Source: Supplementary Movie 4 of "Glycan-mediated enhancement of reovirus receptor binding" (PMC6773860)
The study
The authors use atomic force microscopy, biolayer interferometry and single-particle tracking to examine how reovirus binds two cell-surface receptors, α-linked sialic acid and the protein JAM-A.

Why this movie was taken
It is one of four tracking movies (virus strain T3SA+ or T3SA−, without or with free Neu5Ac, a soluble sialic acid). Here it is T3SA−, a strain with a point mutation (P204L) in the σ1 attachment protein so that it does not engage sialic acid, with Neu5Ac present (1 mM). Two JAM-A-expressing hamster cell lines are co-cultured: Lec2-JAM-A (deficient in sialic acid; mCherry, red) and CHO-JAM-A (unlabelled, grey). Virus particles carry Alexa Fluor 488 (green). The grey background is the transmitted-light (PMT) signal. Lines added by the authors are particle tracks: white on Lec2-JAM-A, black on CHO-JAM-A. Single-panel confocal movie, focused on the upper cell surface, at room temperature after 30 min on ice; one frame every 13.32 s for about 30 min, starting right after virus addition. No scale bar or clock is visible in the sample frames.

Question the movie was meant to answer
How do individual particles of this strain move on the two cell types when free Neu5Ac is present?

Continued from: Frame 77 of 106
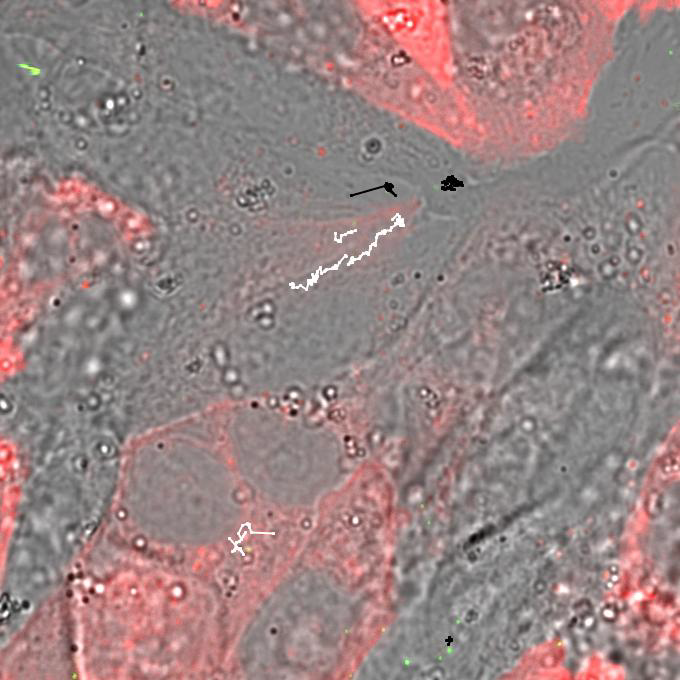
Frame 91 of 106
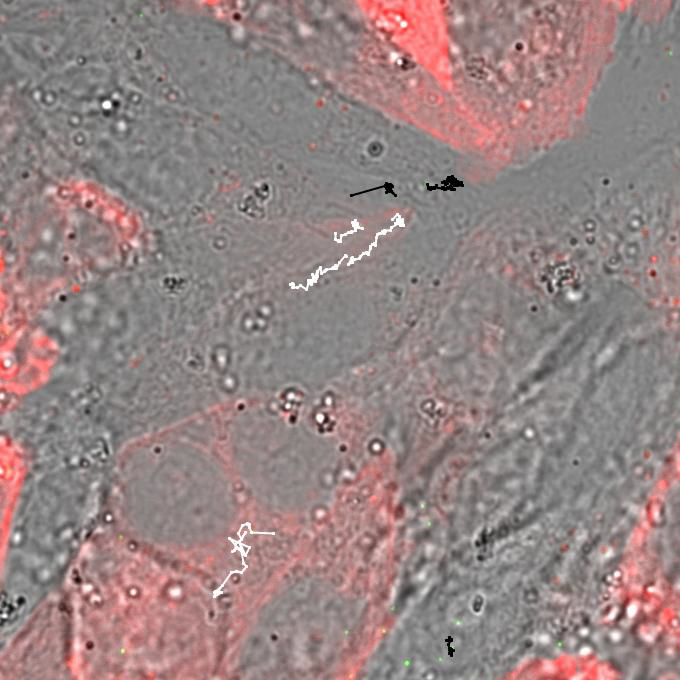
Virions that looked confined are escaping and stopping again, on both cell types. On the large Lec2 cell, the perinuclear virion leaves its small zone, travels about 5–6 µm (by nuclear size) away from the nucleus in two minutes and stops beside a refractile cytoplasmic granule, where its signal persists for about 40 s and then fades. Local wandering was therefore only a phase. Intermittent loss and recovery of σ1–JAM-A contacts could explain this, but with the focus at nuclear level, so could outward vesicle transport.

Another, untracked virion lingers at the border of the Lec2 cell below, then moves about 5 µm inward in a minute and a half, so such excursions are not peculiar to one virion.

Near the thin cell, the long-confined CHO virion steps nearly 1 µm out of its knot and creeps almost as far again, with faint signal at its track end. The tip of a Lec2 cell advances toward it as it moves, so membrane disturbance is possible, as is linkage to another virion. The other CHO track lengthens by about 1 µm.

A newly visible virion stays near the large Lec2 nucleus for about a minute, perhaps a fresh capture. CHO confinement is now less absolute, weakening any clear cell-type difference.

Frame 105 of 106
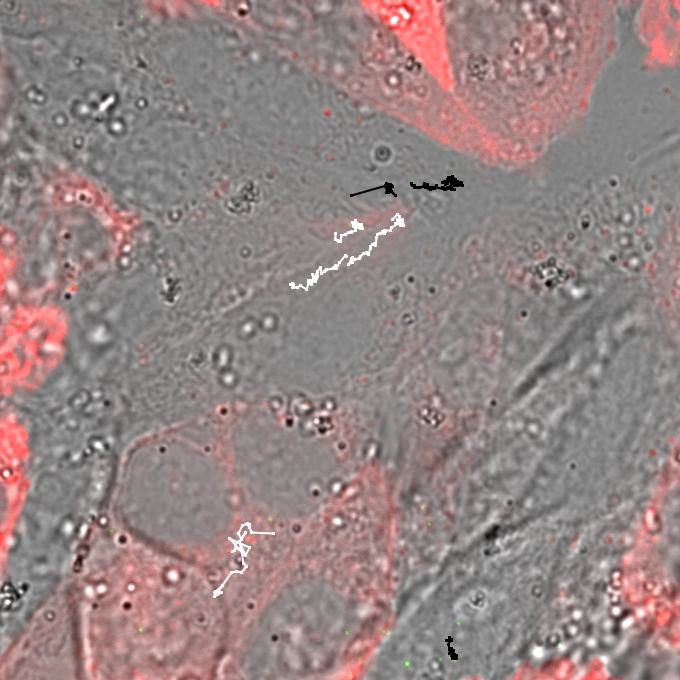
A CHO-bound virion is now wandering off steadily, rather than snapping back into its confined zone. Its black track holds for about a minute, then creeps 1–2 µm (by nuclear size) over the next two, with faint virus signal at its advancing end. The neighbouring Lec2 tip swings the other way meanwhile, so direct pushing by that cell, which I suggested earlier, looks less likely; JAM-A diffusion or stepwise σ1 exchange could explain the slow drift.

The untracked virion on the lower Lec2 cell is far more mobile. It advances another 3–4 µm, doubles back about as far within 40 s and then returns, so it is not being carried steadily in one direction. Nearby on CHO, the lower track gains under 1 µm and the untracked virions around it have not moved, while streaks at the adjacent Lec2 border appear only briefly, as passing particles would. On the thin Lec2 cell, the newest track thickens in place. The perinuclear track scarcely changes, but without virus signal at its end, arrest and ended tracking look alike.

Both cell types thus support pauses and excursions, plausibly through JAM-A. These few tracks establish no cell-type difference, and any Neu5Ac effect needs the companion movies.

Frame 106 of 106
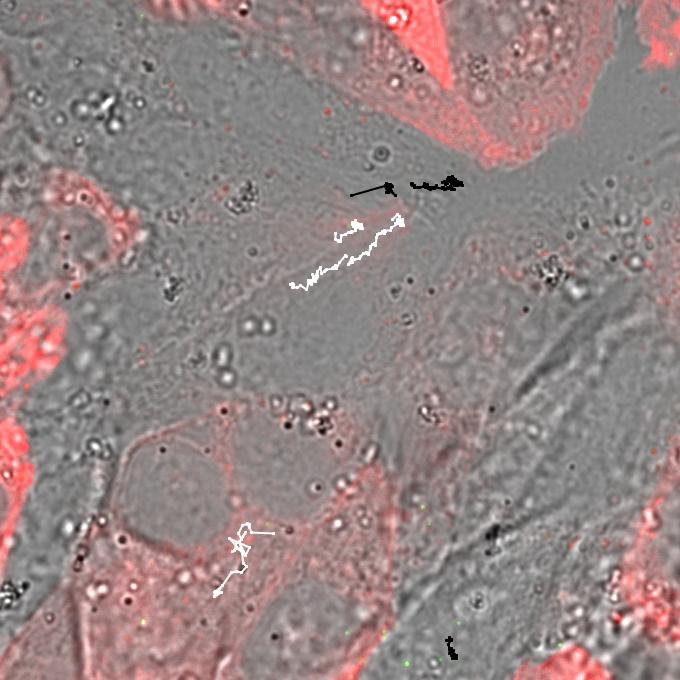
No tracked virion makes a new excursion in this last 13 s: none of the tracks on Lec2 or CHO cells visibly lengthens. Where no clear virus signal marks a track's end, this cannot separate a held virion from ended tracking. Firmer evidence comes from the untracked virions around the lower CHO track, which still show Alexa 488 signal on their old sites: the bright clump has been there for about 18 minutes and two neighbours for about 14. JAM-A tethering could hold them, but immobility this complete also fits particles stuck to the substrate or matrix. On the lower Lec2 cell, the roaming virion shifts by about 1 µm (by nuclear size), still mobile.

The cells reshape around the held virions. Granules jostle in the CHO cytoplasm, and Lec2 margins move, one advancing about 2 µm near the lower CHO virions, yet those virions do not move with it. Local attachment with occasional excursions remains the pattern, with no established cell-type difference.

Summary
Reovirus attaches through the σ1 fibre. In T3SA−, P204L weakens sialic acid binding, so JAM-A, expressed by both cell types, is the probable anchor here, though it is not labelled. In the first minute most virions appeared as broken streaks, probably moving in the fluid or loosely attached, while a few were held from the start. By 1.5–2 min several virions stayed in place on Lec2 cells, and by 5.5 min one was clearly confined on a CHO cell. Attachment was not permanent. Between about 5 and 14 min, two virions on a thin Lec2 cell each crept several micrometres away from its tip, while a third beside them stayed within about 1 µm. Near a large Lec2 nucleus, another moved, wandered locally (about 16–17 min) and then travelled 5–6 µm by 20 min; an untracked virion on the next Lec2 cell roamed as far between 18 and 23 min. The long-confined CHO virion left its knot at 17 min and drifted 3–4 µm by 23 min. Sliding with JAM-A or stepwise exchange of σ1 contacts would explain this. Focus shifts obscure most losses, and no uptake step was seen.

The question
The movie answers this partly. With Neu5Ac present, virions on both cell types alternate local confinement with slow excursions. Four white Lec2 tracks include longer paths (frames 58, 72, 76, 91), whereas three black CHO tracks are mostly compact (26, 41, 76). One CHO track also begins with a straight 4 µm step (32), which probably records capture of a free particle, and another virion escaped late (91, 105). Seven tracks, two of which stop with a focal shift (66), cannot establish a cell-type difference, and untracked virions include both confined and roaming ones. Similar behaviour would fit JAM-A binding independent of sialic acid. The T3SA− movie without Neu5Ac shows, by eye, the same mixture of dot-like tracks, a straight CHO step and short Lec2 wanderings, but only pooled displacement analysis could show whether Neu5Ac changes motion.

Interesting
Two virions on the thin Lec2 cell followed nearly one line away from its tip (frames 41–65). Cortical flow or cell retraction might carry JAM-A; a confined neighbour and a later virion moving oppositely keep confidence low. Actin imaging, membrane-bound beads and myosin inhibition could test this.

Several virions over a thin CHO region did not move relative to one another for about 14 min, one clump keeping its site for 18 min (frames 24–106), while granules and a Lec2 margin moved around them. Strong multivalent JAM-A binding could do this, but so could adsorption to the substrate. Virus on cell-free glass and on JAM-A-negative cells would separate these.

Fewer virus spots are visible late than at 2 min (frames 11, 76, 106). Detachment, uptake, bleaching or defocus could explain this. Some immobile spots dimmed two- to fourfold in place, so bleaching or focus probably contributes. Autofocused z-stacks, a bleaching control and an acid-sensitive second dye would help.

